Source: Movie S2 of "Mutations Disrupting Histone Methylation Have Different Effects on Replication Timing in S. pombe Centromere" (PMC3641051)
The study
The authors use live imaging and molecular assays in Schizosaccharomyces pombe to ask how heterochromatin proteins behave at the centromere through the cell cycle, and how mutants lacking them affect DNA replication there.

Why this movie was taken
It follows Swi6, the yeast HP1 homologue, which binds histone H3 methylated on lysine 9, in living, asynchronously growing cells at 30°C. The strain carries GFP-Swi6 and Sad1-DsRed, with no mutant or drug treatment described. GFP-Swi6 appears green; Sad1-DsRed, which marks the spindle pole body next to the centromeres, appears to be shown in magenta, with overlap whitish (the paper does not state the display colours). Duplication of the Sad1 spot is used to mark the start of mitosis. Each frame is a deconvolved maximum projection of 14 z-sections 0.4 µm apart, with brightfield outlines, every 3 min for about 99 min. One field. Scale bar 15 µm.

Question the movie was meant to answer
Where is Swi6 relative to the spindle pole body as cells go through mitosis and divide, and does this change over time?

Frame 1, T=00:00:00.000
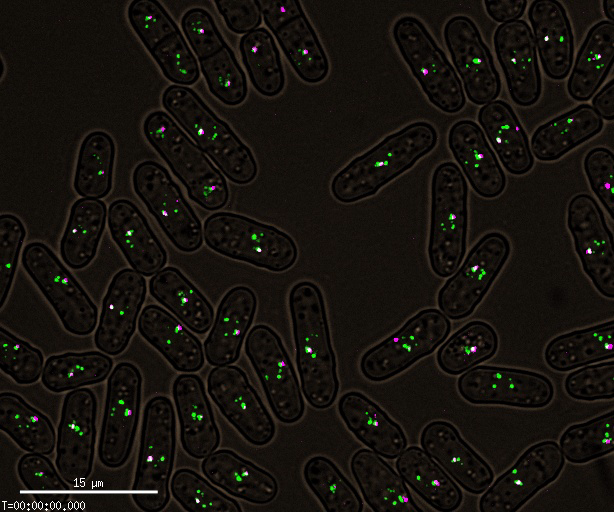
These fission yeast cells are mostly in interphase, with centromeric heterochromatin gathered at the spindle pole body (SPB). In most cells, a single Sad1 spot touches or overlaps a GFP-Swi6 focus, while one to several other Swi6 foci lie within a micrometre or two, in the nuclear region. From other work, interphase centromeres cluster beneath the SPB, and Swi6 binds H3K9-methylated nucleosomes there, at telomeres and at the silent mating-type locus. The SPB-linked focus is therefore the centromere cluster, and the separate foci are probably telomeres and the mating-type region, though no marker here distinguishes them.

The population is asynchronous. Long G2 dominates the fission yeast cycle, which fits the many single-SPB cells. A few cells are further on: one long cell without an obvious septum carries well-separated Sad1 spots toward its two ends, each with Swi6 nearby, so its nuclei have probably just segregated. Three neighbours have a septum. Two of them show Swi6 foci in both compartments; in the third, the outer compartment, cut by the edge of view, shows Sad1 without visible Swi6. S phase typically occurs around this stage.

The movie tests whether Swi6 stays at centromeres once the SPB duplicates. In other studies, H3 serine 10 phosphorylation loosens Swi6/HP1 binding in mitosis, so the SPB-linked focus is the one to follow through division and re-entry into S phase.

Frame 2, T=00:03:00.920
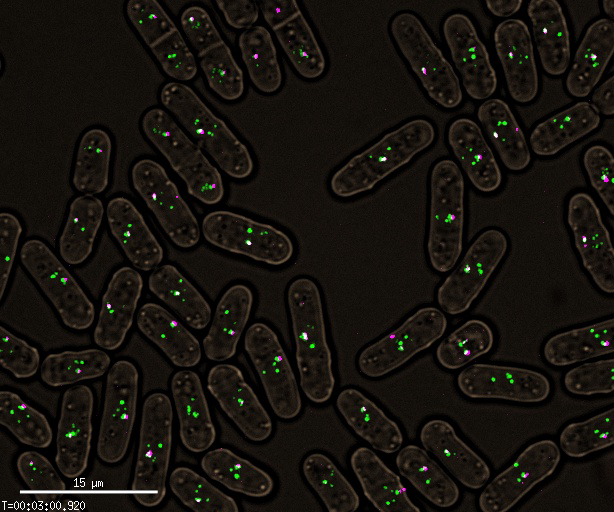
Interphase nuclei keep their centromeric heterochromatin tethered at the SPB while the rest of their heterochromatin shifts around it. Over these three minutes most cells keep a Swi6 focus touching or overlapping Sad1, whereas the unattached foci change spacing. In one cell a Swi6 focus that lay over 1 µm from the SPB is now roughly half that distance away, and in a neighbour the cluster beside Sad1 has rearranged into one compact spot with small satellites. This fits firm anchoring of centromeres, with other loci, probably telomeres or the mating-type region, drifting through constrained chromatin motion and nuclear rotation. Flattening the z-stack can exaggerate or hide such shifts.

No cell clearly duplicates its Sad1 spot or loses its Swi6 foci, so no new mitotic entry is evident. The long cell with segregated SPBs keeps Swi6 near both, consistent with Swi6 being present on both daughter nuclei. Septa look sharper mainly because brightfield focus changed.

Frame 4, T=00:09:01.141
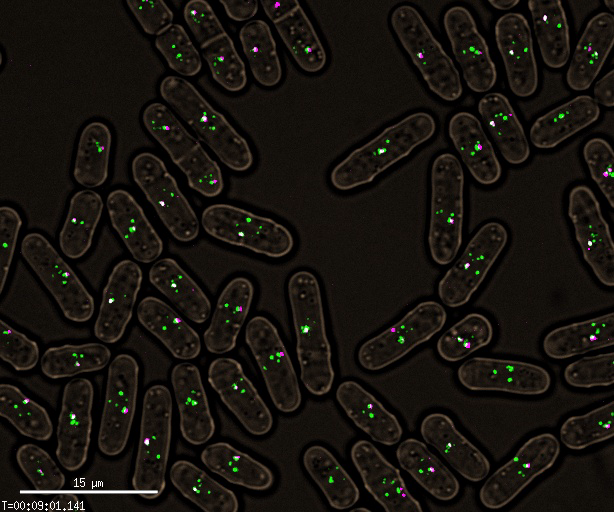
One septated cell has completed separation: its two compartments, joined by a flat septum at 3 min, now have rounded facing ends and are hinged at a slight angle. In other work, glucanases digest the primary septum and surrounding wall, and turgor then bulges the new ends outward, which fits the rounding already begun at 6 min. Both daughters keep compact Swi6 foci. In the fully visible one no Sad1 spot can be made out, so which of its foci sits at the SPB is unknown. S phase usually overlaps septation in fission yeast, so these nuclei are probably at or just past centromere replication, with Swi6 heterochromatin already present.

Interphase cells keep their anchoring: Swi6 continues to touch or overlap Sad1 in most, while the satellite foci change spacing, merge and separate. This strengthens the idea of a tethered centromere cluster among more mobile loci. A few Sad1 spots look double, but none separates progressively, so there is still no clear mitotic entry.

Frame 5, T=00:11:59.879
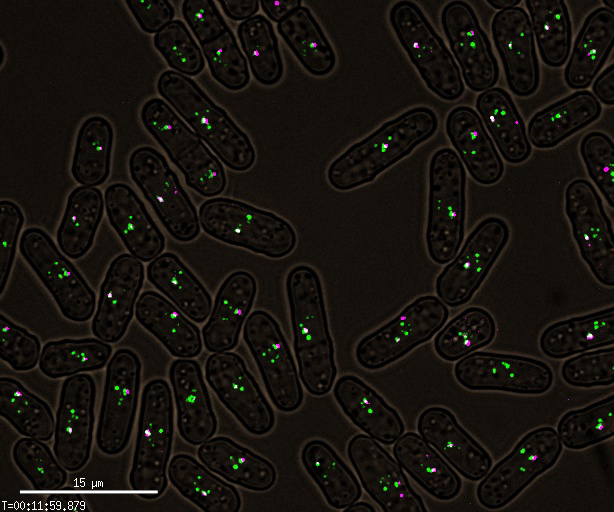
Centromeric heterochromatin travels with the SPB when the SPB moves. In two neighbouring interphase cells the Sad1 spot shifts about 1.5–2 µm along the long axis in three minutes, in opposite directions, so stage drift cannot explain it. Each SPB takes a Swi6 focus with it, and in both cells Sad1 ends up on the other side of its satellite foci. Cytoplasmic microtubules attached at the SPB probably push the nucleus or turn it, as known from other work in fission yeast. The tether therefore appears to hold under force while other heterochromatic loci rearrange.

A second septated cell has now separated: its daughters, divided by a flat septum at 9 min, have rounded facing ends. The one fully in view keeps Swi6 beside Sad1.

Several cells show faint extra Sad1 dots, but these change position or lack a matching Swi6 focus, so they are not yet convincing evidence of SPB duplication or mitotic entry.

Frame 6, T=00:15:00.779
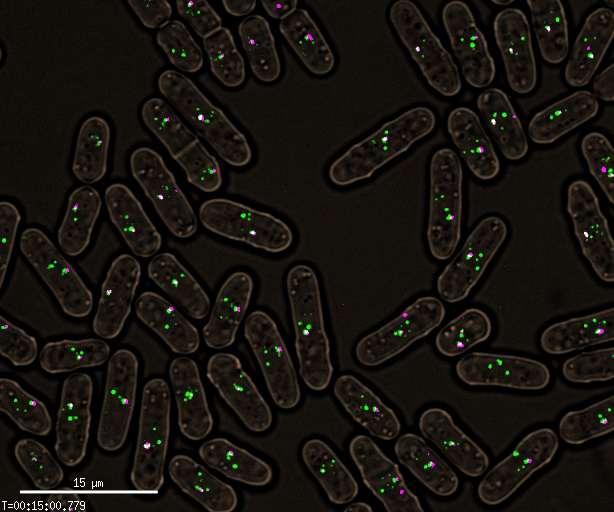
Cytokinesis advances in two cells, and each daughter nucleus that can be followed already has Swi6 beside its SPB. The long cell seen earlier with segregated SPBs, a Sad1–Swi6 pair in each half, has completed a septum between them: only a faint line crossed it from 3 to 9 min, and it is now sharp, in a focus where neighbouring septa looked equally crisp before. In another cell, divided by a flat septum at 12 min, the facing ends have rounded and the daughters are hinged, so it has separated within about three minutes.

Interphase SPBs remain mobile. In one cell Sad1 shifts about 2.5 µm along the long axis, passing from one side of its satellite foci to the other and keeping a Swi6 focus with it, probably as microtubule forces turn or displace the nucleus. In another, scattered satellites gather into one cluster while the SPB-linked focus stays put.

No Sad1 spot convincingly duplicates, so loss of Swi6 at mitotic entry remains untested.

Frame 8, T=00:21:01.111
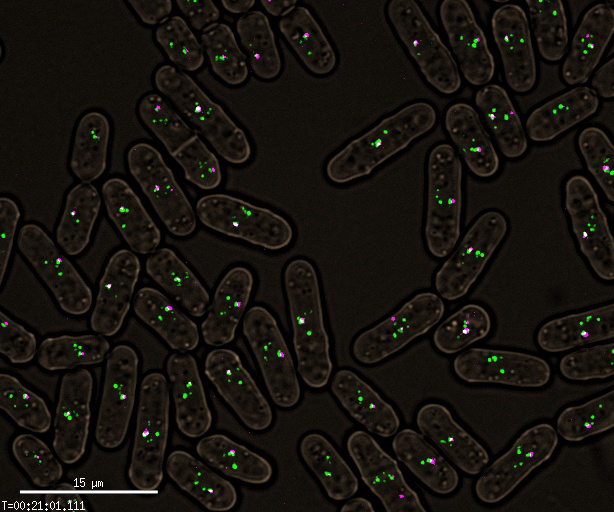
Interphase nuclei keep rearranging around a stable SPB-centromere attachment. In one cell, a nearly single Swi6 cluster opens into a focus on Sad1 plus separate satellites while the SPB shifts about 1.5 µm toward one end. In another, satellites gather tightly around Sad1. Since clustering goes both ways among neighbours, chromatin motion and nuclear turning are more likely causes than a cell-cycle change in Swi6 binding.

The elongated septated cell keeps its flat septum for these six minutes, so its separation has not begun. In each compartment Swi6 forms several small foci near Sad1, looser than in most interphase cells; whether this reflects recent mitosis or ongoing S phase is unclear.

Two cells keep a second Sad1 dot about 1.5–2 µm from the SPB through the interval, but the pairs do not move steadily apart and the extra dots lack a clear Swi6 focus. Mitotic entry therefore remains unproven.

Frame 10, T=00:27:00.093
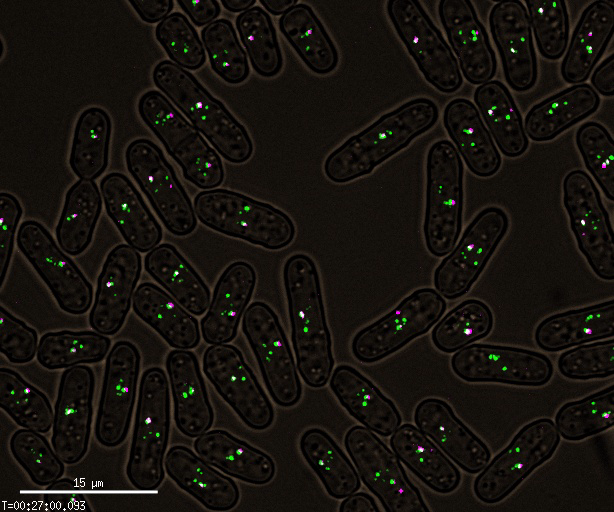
Centromere clusters keep following SPBs that move on the scale of the nucleus. In two interphase cells Sad1 shifts about 2 µm along the long axis and ends up beside a Swi6 focus. One makes the move within a single three-minute step, while the other continues over the full six minutes. In a longer cell the SPB and its Swi6 focus pull away from the satellite foci, then hold that distance. Microtubule forces acting on the SPB probably produce these moves, with the other heterochromatic loci following less directly.

The elongated septated cell has still not visibly split, although its septum is less distinct after a brightfield focus change. In one daughter compartment Sad1 moves about 1.5 µm toward the septum and stays close to its small Swi6 foci, so the SPB becomes mobile before separation.

The short cell with a second Sad1 dot keeps it about 2 µm from the SPB, still without spindle-like elongation or its own Swi6 focus, which argues against mitosis. Faint second dots in other cells remain inconclusive.

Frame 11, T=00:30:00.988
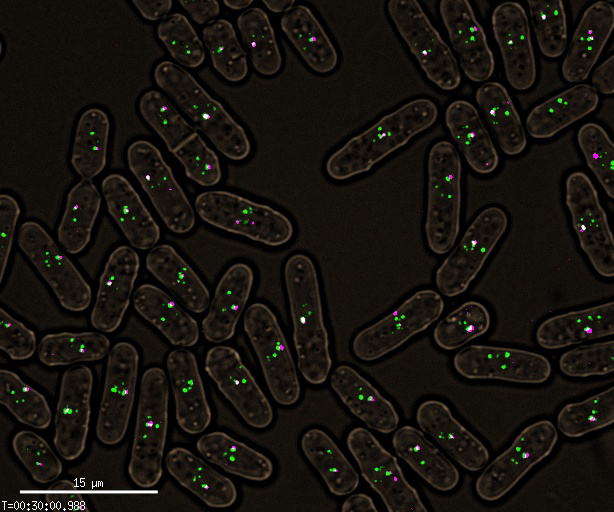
One cell is now a credible candidate for mitotic entry. The long cell below the septated pair showed one Sad1 spot overlapping a bright Swi6 focus at 27 min. It now has two Sad1 spots about 1.7 µm apart, without the bright Swi6 overlap. Only weak Swi6 remains between them, while brighter foci persist about 1 µm away. This fits SPB separation on a short spindle, with Swi6 loosening from the centromeres, probably after H3 serine 10 phosphorylation. A passing extra dot or a nuclear turn could look similar in projection, so continued Sad1 separation is needed as proof.

Interphase nuclei keep their SPB-linked Swi6 as other loci rearrange: in one cell satellites spread into several foci, and in another they gather around Sad1. In a third, Sad1 and Swi6 move together about 1.5 µm along the cell.

The elongated septated cell remains joined at a flat septum, still with Swi6 near both SPBs.

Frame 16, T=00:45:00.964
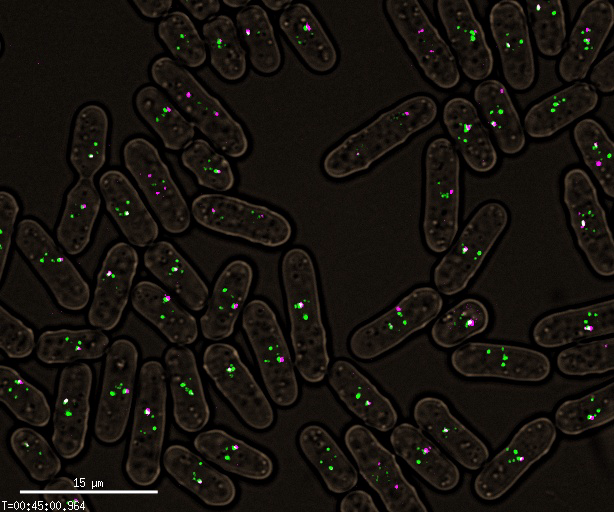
Several cells have now entered mitosis, and their centromeres lose most Swi6 as the SPBs separate. The earlier candidate proves genuine: its Sad1 spots stay about 2 µm apart until around 36 min, reach 3 µm by 42 min, then jump to over 5 µm in the last step. That slow-then-fast course suggests a short metaphase-like spindle followed by anaphase elongation. Its Swi6 falls to about a fifth of the starting signal by 42 min. Small foci lie near both poles at 45 min, but the total has barely risen, so they may be residual Swi6 carried with the centromeres or the first rebinding.

At least two other long cells replace a bright Sad1–Swi6 overlap with two separating Sad1 spots and weak Swi6; another reaches about 7 µm. Interphase neighbours keep steady Swi6, so bleaching cannot explain the loss. Release fits H3 serine 10 phosphorylation; Aurora kinase phosphorylation of Swi6 itself is another candidate (PMC12580653), and neither is tested here. One further cell has strongly weakened Swi6 and three Sad1 dots, one an extra dot it carried before mitosis.

The old septated cell begins to split at 33 min and is rounded and hinged by 39 min, both daughters retaining Swi6 near Sad1. Elsewhere, two end-to-end cells taper toward each other and a narrow neck forms at their contact, which suggests mating.

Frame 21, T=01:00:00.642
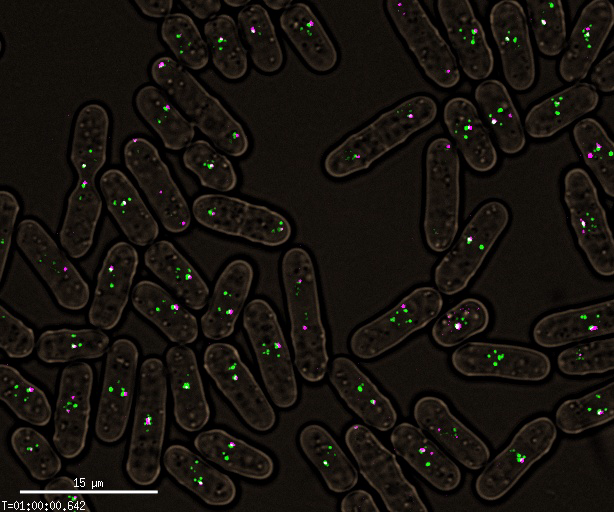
Mitotic cells now show Swi6 returning to the centromeres late, as the segregated SPBs reach the cell ends. The first candidate stretches from about 5 µm between SPBs to about 10 µm by 51 min. Its SPBs then draw back 2–3 µm, probably as the anaphase spindle disassembles, and Swi6 builds into compact clusters beside both by 57–60 min. A second long cell likewise regains Swi6 near each SPB.

Return is uneven: several cells have Sad1 spots 9–11 µm apart with little or no Swi6 at one or both poles. One of these had the same spindle length as the first candidate at 39–42 min, yet holds only a quarter of its starting Swi6, nearly all at one pole, when the candidate is back to about 70%. The cell with three Sad1 dots has also lost almost all Swi6; its outer two have separated while the third stays between them, still unexplained. Another cell loses its bright Sad1–Swi6 overlap near 51 min and has SPBs 5 µm apart by 60 min. Swi6 also weakens in a few others, probably entering mitosis.

In the recently separated daughters, one SPB moves about 1 µm toward the division site while the other shows no net shift, and both keep Swi6.

The two end-to-end cells now share an open neck without a cross-wall. Each SPB approaches it from its own side with Swi6 attached, until they lie about 2 µm apart, as expected when mating partners bring their nuclei together.

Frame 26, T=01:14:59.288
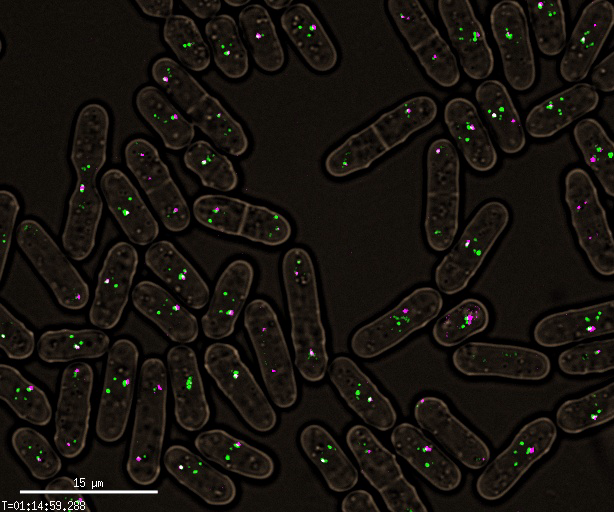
Cells that had segregated their SPBs now rebuild centromeric heterochromatin and divide. At least five long cells form or sharpen a medial septum, with Swi6 in both halves near Sad1. One had almost no Swi6 at 60 min, but by 75 min has a focus near each end and a faint septum. Swi6 therefore returns before the daughters separate, around the time S phase is expected from other work, although no replication marker is shown.

A second wave repeats the cycle. One cell with a bright Sad1–Swi6 overlap at 60 min has SPBs about 2 µm apart at 63 min, 3 µm at 69 min and 8 µm at 75 min, when small Swi6 foci already lie near both. A nearby cell lags: Sad1 spots stay near 3 µm at 69–72 min, then reach 4.5–5 µm as Swi6 nearly vanishes. Anaphase thus accelerates after a slower phase. Another cell's bright Swi6 cluster disperses from 63 min to faint specks, now drawn out along the cell, so it is probably in mitosis too; it shows no Sad1 signal with which to stage it.

The joined pair completes its approach: the two SPBs meet in the neck at 63–69 min and a single Sad1 spot with Swi6 remains through 75 min. This fits SPB and nuclear fusion after mating, though no nuclear envelope or DNA marker is shown.

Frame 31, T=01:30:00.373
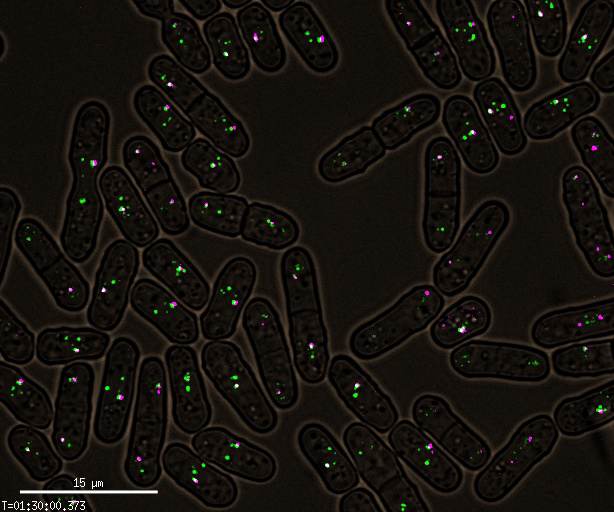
The second wave of mitosis spreads, again with Swi6 lost from the centromeres before the SPBs have moved far apart. A cell that had a bright Sad1–Swi6 overlap at 75 min already has two Sad1 spots about 2 µm apart and less than half its Swi6 at 78 min; the spots are roughly 5 µm apart by 90 min, with only weak Swi6. Its neighbour, whose Swi6 had loosened beside one Sad1 spot, now has Sad1 near each end and only traces of Swi6. A third holds Sad1 spots about 1.7 µm apart at 81–84 min and 3 µm by 90 min, with a faded Swi6 cluster between them, so it is leaving its short-spindle phase. The cell with dispersed specks now carries weak Swi6 toward both ends, which suggests segregation, though Sad1 is still not visible.

Cells further along rebuild heterochromatin: the cell nearly devoid of Swi6 at 60 min keeps small Swi6 foci in both halves as its septum becomes distinct. Two septated cells split late, one starting around 87 min and the other by 90 min, with Swi6 in both daughters. Interphase neighbours retain bright foci, so the loss is specific to mitosis and reversible.

In the mated pair, the single SPB starts to swing through the neck, nearly 3 µm one way and then back between 81 and 87 min, with other Swi6 foci strung out near it. This resembles early horsetail movement of a meiotic nucleus.

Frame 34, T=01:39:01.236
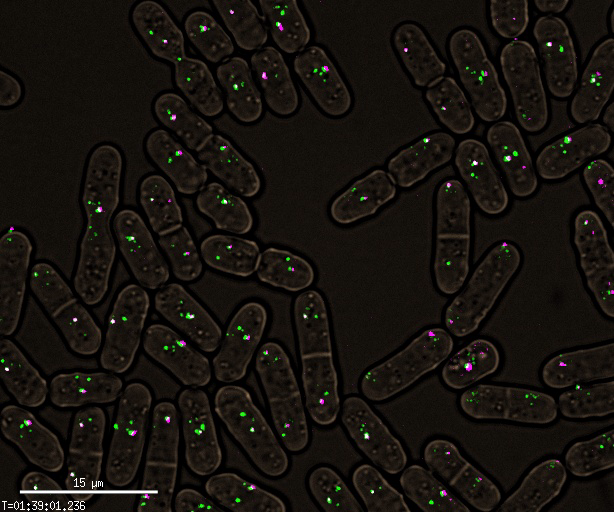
The second wave of mitosis now runs through anaphase, and heterochromatin returns as the SPBs reach the cell ends. One cell's Sad1 spots separate from about 5 to 8 µm in three minutes, then stop near 10 µm, where small Swi6 foci lie beside both. The cell with Sad1 spots 3 µm apart at 90 min reaches 9 µm by 96 min, with Swi6 still weak.

Cells further along divide. The cell with dispersed specks gains a clear septum with Swi6 foci in both halves, supporting earlier segregation even without visible Sad1. Two others show sharper septa with Swi6 beside Sad1 on both sides, and several septated pairs split.

The mated pair, now one waisted zygote with a single SPB, shows horsetail-like movement: the SPB swings about 3 µm one way, then 8 µm back through the neck, then 4 µm in reverse, keeping Swi6 with it while other foci string out behind. In other work, telomeres cluster at the SPB and centromeres detach from it when cells mate (PMC5017736), so the leading Swi6 here may mark telomeres. Microtubules and dynein probably drive the swings; neither is shown.

Overall, Swi6 occupies interphase centromeres, largely leaves them as SPBs separate, and returns before daughters part.

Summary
Fission yeast cells gather their centromeres under the SPB, where Swi6 marks heterochromatin. In interphase (0–27 min), a Swi6 focus stays beside Sad1 even when the SPB moves 1.5–2.5 µm in three minutes. The satellite foci, probably telomeres and the mating-type locus, rearrange more freely.

From about 30 min, cells enter mitosis asynchronously. Two Sad1 spots replace one, and Swi6 falls to roughly 20–40% of its earlier level while they are 2–3 µm apart, then to 2–20% at its lowest, mostly around early anaphase. The first clear case stays short until about 36 min, then lengthens quickly to about 10 µm by 51 min. Small Swi6 foci lie near its poles by 45 min, and clear recovery comes at 57–60 min. Other cells still lack Swi6 at 9–11 µm. A second wave repeats this from about 60 min. Septa then form, and daughters separate with Swi6 beside their SPBs. One pair of cells instead mates.

Release may follow H3 serine 10 phosphorylation or Aurora phosphorylation of Swi6 (PMC12580653), both known from other work; the movie tests neither.

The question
Swi6 sits beside the SPB in interphase, mostly leaves as duplicated SPBs separate, returns gradually from late anaphase through septation, and is present when daughters part. The movie answers this clearly for the overall sequence. Interphase association shows at 0–27 min; in the first cell, loss shows at 30–45 min and return at 48–60 min. The 60 and 99 min frames show the contrast within one field: one long cell nearly empty of Swi6 at 60 min has a septum and Swi6 in its halves by 99 min. Interphase neighbours hold steady Swi6 for all 99 min, which argues against bleaching.

Exact timing is only partly answered: sampling is every 3 min, projection hides depth, and return varies even between cells with matching spindles. No marker shows S phase or distinguishes centromeres from other loci. ChIP in other work puts most Swi6 return in late S phase (PMC5295031), so these early foci may be a first, partial wave.

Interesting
1. Two end-to-end cells fuse. They taper toward each other, share an open neck by about 48–60 min, bring their SPBs together into one Sad1 spot by 69 min, and then show that SPB swinging up to 8 µm in three minutes with foci trailing. This suggests mating, nuclear fusion and horsetail movement. In horsetail nuclei telomeres lead and centromeres detach (PMC5017736), so the SPB-linked Swi6 may not be centromeric. Fairly confident; test with Taz1, a centromere marker and a dynein mutant.

2. Swi6 seems to leave more than centromeres: some anaphase cells keep under 5% of their foci signal anywhere. Release may be genome-wide, with separate return times at each locus. Moderately confident, since faint foci may be missed; test with Taz1 and tagged mating-type loci, plus Aurora B inhibition.

3. Some extra Sad1 dots never become poles. One persists for 99 min in a non-dividing cell; another is present from the start of the movie and stays between separating poles. They could be DsRed aggregates or Sad1 elsewhere on the envelope, and they make a double Sad1 spot alone a poor sign of mitosis. Low confidence about their nature; test with Sad1-GFP and a second SPB protein.

